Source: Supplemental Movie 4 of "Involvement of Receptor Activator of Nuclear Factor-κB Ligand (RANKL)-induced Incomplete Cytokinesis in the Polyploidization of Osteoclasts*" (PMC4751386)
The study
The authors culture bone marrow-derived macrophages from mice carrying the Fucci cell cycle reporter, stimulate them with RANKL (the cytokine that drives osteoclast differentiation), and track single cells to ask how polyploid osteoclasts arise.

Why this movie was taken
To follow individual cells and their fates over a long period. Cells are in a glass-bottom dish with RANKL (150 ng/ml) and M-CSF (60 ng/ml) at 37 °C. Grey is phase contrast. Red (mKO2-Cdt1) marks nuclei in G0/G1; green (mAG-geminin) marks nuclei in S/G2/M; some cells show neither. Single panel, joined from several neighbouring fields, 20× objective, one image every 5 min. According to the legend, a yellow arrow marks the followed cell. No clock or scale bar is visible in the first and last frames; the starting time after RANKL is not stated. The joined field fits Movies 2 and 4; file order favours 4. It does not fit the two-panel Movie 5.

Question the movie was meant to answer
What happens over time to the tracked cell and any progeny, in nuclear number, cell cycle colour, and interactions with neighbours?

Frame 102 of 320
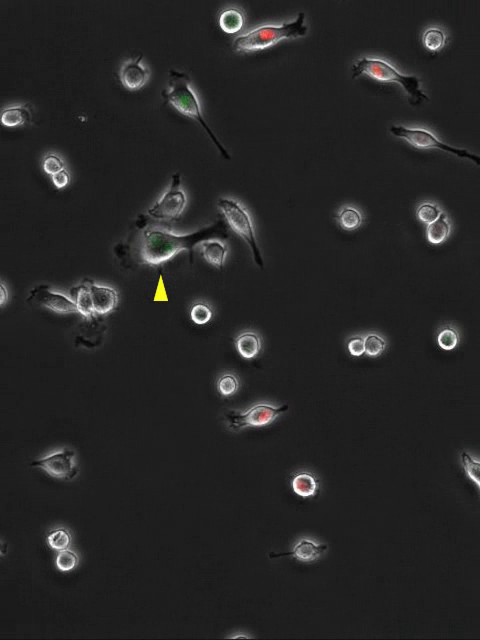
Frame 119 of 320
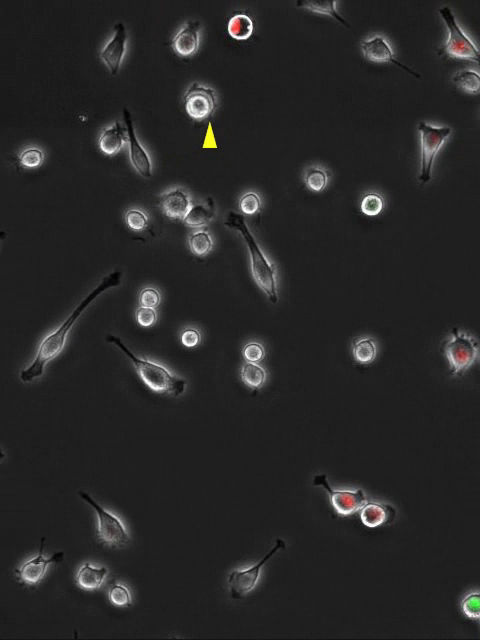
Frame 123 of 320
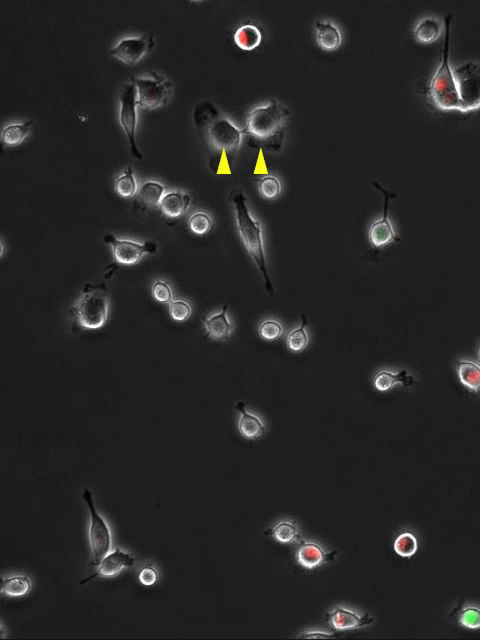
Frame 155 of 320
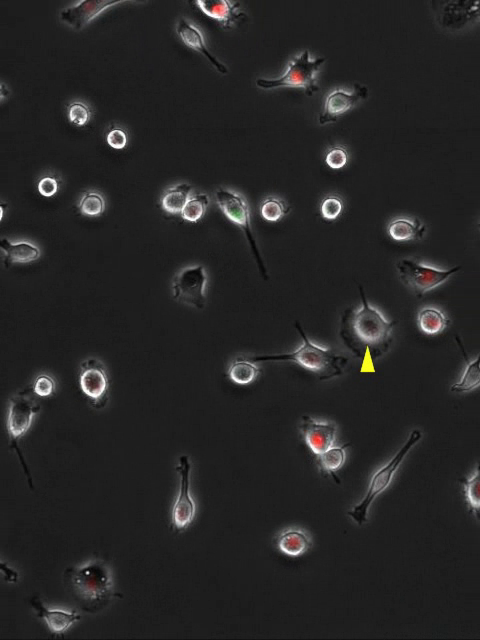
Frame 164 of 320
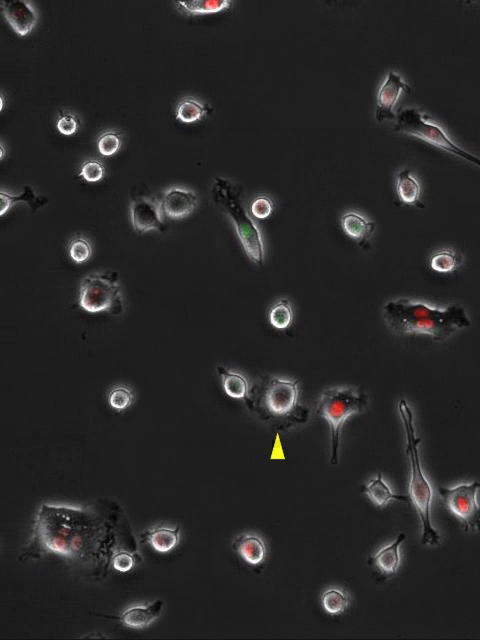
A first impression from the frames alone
Some precursors appear to go from unlabelled to geminin-positive without a visible Cdt1 phase, suggesting two branches of the culture. Seen: an elongated cell stays unlabelled in sampled frames and then gains geminin without evident Cdt1. Late in the movie, small unlabelled cells gain geminin, divide, and leave unlabelled offspring that press on the multinucleated cell without merging. Neighbours meanwhile build strong Cdt1, and every clear fusion involves Cdt1-positive cells. Inference: fast cyclers may enter S phase before the G1 reporter accumulates and stay outside the fusing pool, while long-G1 cells become fusogenic. The Cdt1 level would then act as a timer of commitment.

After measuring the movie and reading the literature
One dividing family never shows the G1 colour
In a culture turning into bone-eating giant cells, six of six descendants in one family of precursor cells went from colourless to green and divided without a visible red G1 signal, while daughters of two other late divisions turned red within about five to six hours; a weak reporter is the likeliest reason.

Untested first. This file cannot say whether the reporter gene is silent, dim or truly absent in these cells, or whether dark cells fuse less. No raw intensity, marker or fusion rate was available.

What is seen. The first reader's elongated cell and late small cells belong to one family. A green founder divides at about frame 36. Its two daughters stay colourless for about 12-15 h, turn green and divide at about 175 and 182. Their four daughters do the same and divide at about 275-289. So 6 of 6 followed cells entered green without an accepted red phase, and the eight offspring are not visibly red at frame 298. Away from red neighbours, red reached one unit in 0 of 86 frames for one daughter and 0 of 82 for the other. For the granddaughters the test is weaker: only 2-36 clear frames each, and brief readings up to 3.7 beside red cells.

Does speed explain it? For this family, no. In 2 of 2 followed daughters of other late divisions, red appeared about 4.7-6.2 h after mitosis. The granddaughters stayed dark for about 7.8-11 h, and the family's cycles of about 11.6-18 h are not short for this culture (12.9 +/- 3.3 h). The first two daughters prove less, because most of the field was dark then: 25 of 34 detected objects at frame 100.

Is it a separate branch? Not shown. None of 30 usable green tracks in this movie passed convincingly through red, and Fig. 4B shows another dark-to-green cell. The parents of both matched daughters were also unlabelled before green, yet those daughters turned red. Red cells in Movies 1 and 2 re-entered S phase, and 13 of 145 fusions had a green partner. Red is therefore no one-way commitment mark.

Likeliest cause, inferred. Flow cytometry finds 37% red-positive cells at 24 h, while the movie a few hours later shows almost none, so the display probably hides weak red. The nearest paper I opened, Tomura 2013, reports dimmer red in cycling G1 than in G0 and uneven expression in lymphocytes with this reporter pair. Against this, two daughters and Movie 2's arrowed cell did show red, so weak display cannot explain every cell; a weaker reporter in this family is also needed.

What is left as new is one family, dark through two filmed G1 phases, absent from the figures and passages I read.

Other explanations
1. First reader's account: cycling too fast for red to accumulate. About 8% for this family. For: they cycle repeatedly, and other cyclers in the movie could still fit. Against: dark intervals are about 7.8-15 h, while red appears after about 4.7-6.2 h in 2 of 2 matched daughters and about 3-6 h in Figs. 4A, 5A and 5B. Interdivision times, about 11.6-18 h, are within or above the paper's 12.9 +/- 3.3 h.

2. A real, heritable, low-Cdt1 state outside the fusing pool. About 12%. For: 6 of 6 family members alike, late cycling, no merging seen. Against: one family, contacts of at most about 3 h, no marker, no fusion rate.

3. Red level as a timer of commitment. Under 5%. Against: arrowed cells in Movies 1 and 2 (2 of 2 that were visibly red) re-enter S phase, and 13 of 145 fusions include a green partner (Table 2). Also, the parents of both matched daughters were themselves unlabelled before green, so lacking visible red once does not fix a branch.

4. Tracking or compression artefact as the full explanation. About 5%. R is nearly stationary and the green rise is large; but video chroma coding does set faint red to exactly zero.

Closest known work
Nearest opened paper: PMC3774768 (Tomura 2013, read by keyword). Same: same reporter pair, cycling G1 dimmer than G0, double-negative read as very early G1 or failed probe synthesis, uneven expression in lymphocytes. Differs: lymphocytes and NMuMG cells, no macrophages, no multi-generation pedigree. What is left as new: one macrophage family dark through two filmed G1 phases plus the start of a third.
PMC4751386 (source, opened): population shift from green to red, mostly red fusion, and an unremarked dark-to-green cell in Fig. 4B. Differs: no pedigree; dark pooled with red.
PMC9537338 (not opened, abstract): FUCCI-negative versus red G1 states differ in endothelial fate propensity.
PMC3332436 (not opened, abstract): osteoclasts arise from cell-cycle-arrested precursors.

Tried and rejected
- Fusion per contact, dark versus red: not run; few dark contacts, and the movie ends 31-45 frames after the family's last divisions.
- Red in granddaughters away from red neighbours: run, but only 2-36 clear frames per cell, so a weak test for R1, E1 and E2.
- Census of dark objects: red 33 of 49 and dark 15 of 49 at frame 300. The dark ones include family members and uncurated debris or cell edges, so I do not claim that this family is the only dark or cycling one. Green cells elsewhere late in the movie were not followed.
- D's sister: identity lost; not counted. The second daughter of the about-176 division was not followed to the end.
- Movie 1 overlap count (10 of 20): unreliable, because clipped red nuclei look yellow.
- The first track list mixed in red spill and was filtered; a check crashed and was repeated.
- No duplicate frames; frame spacing is uneven.

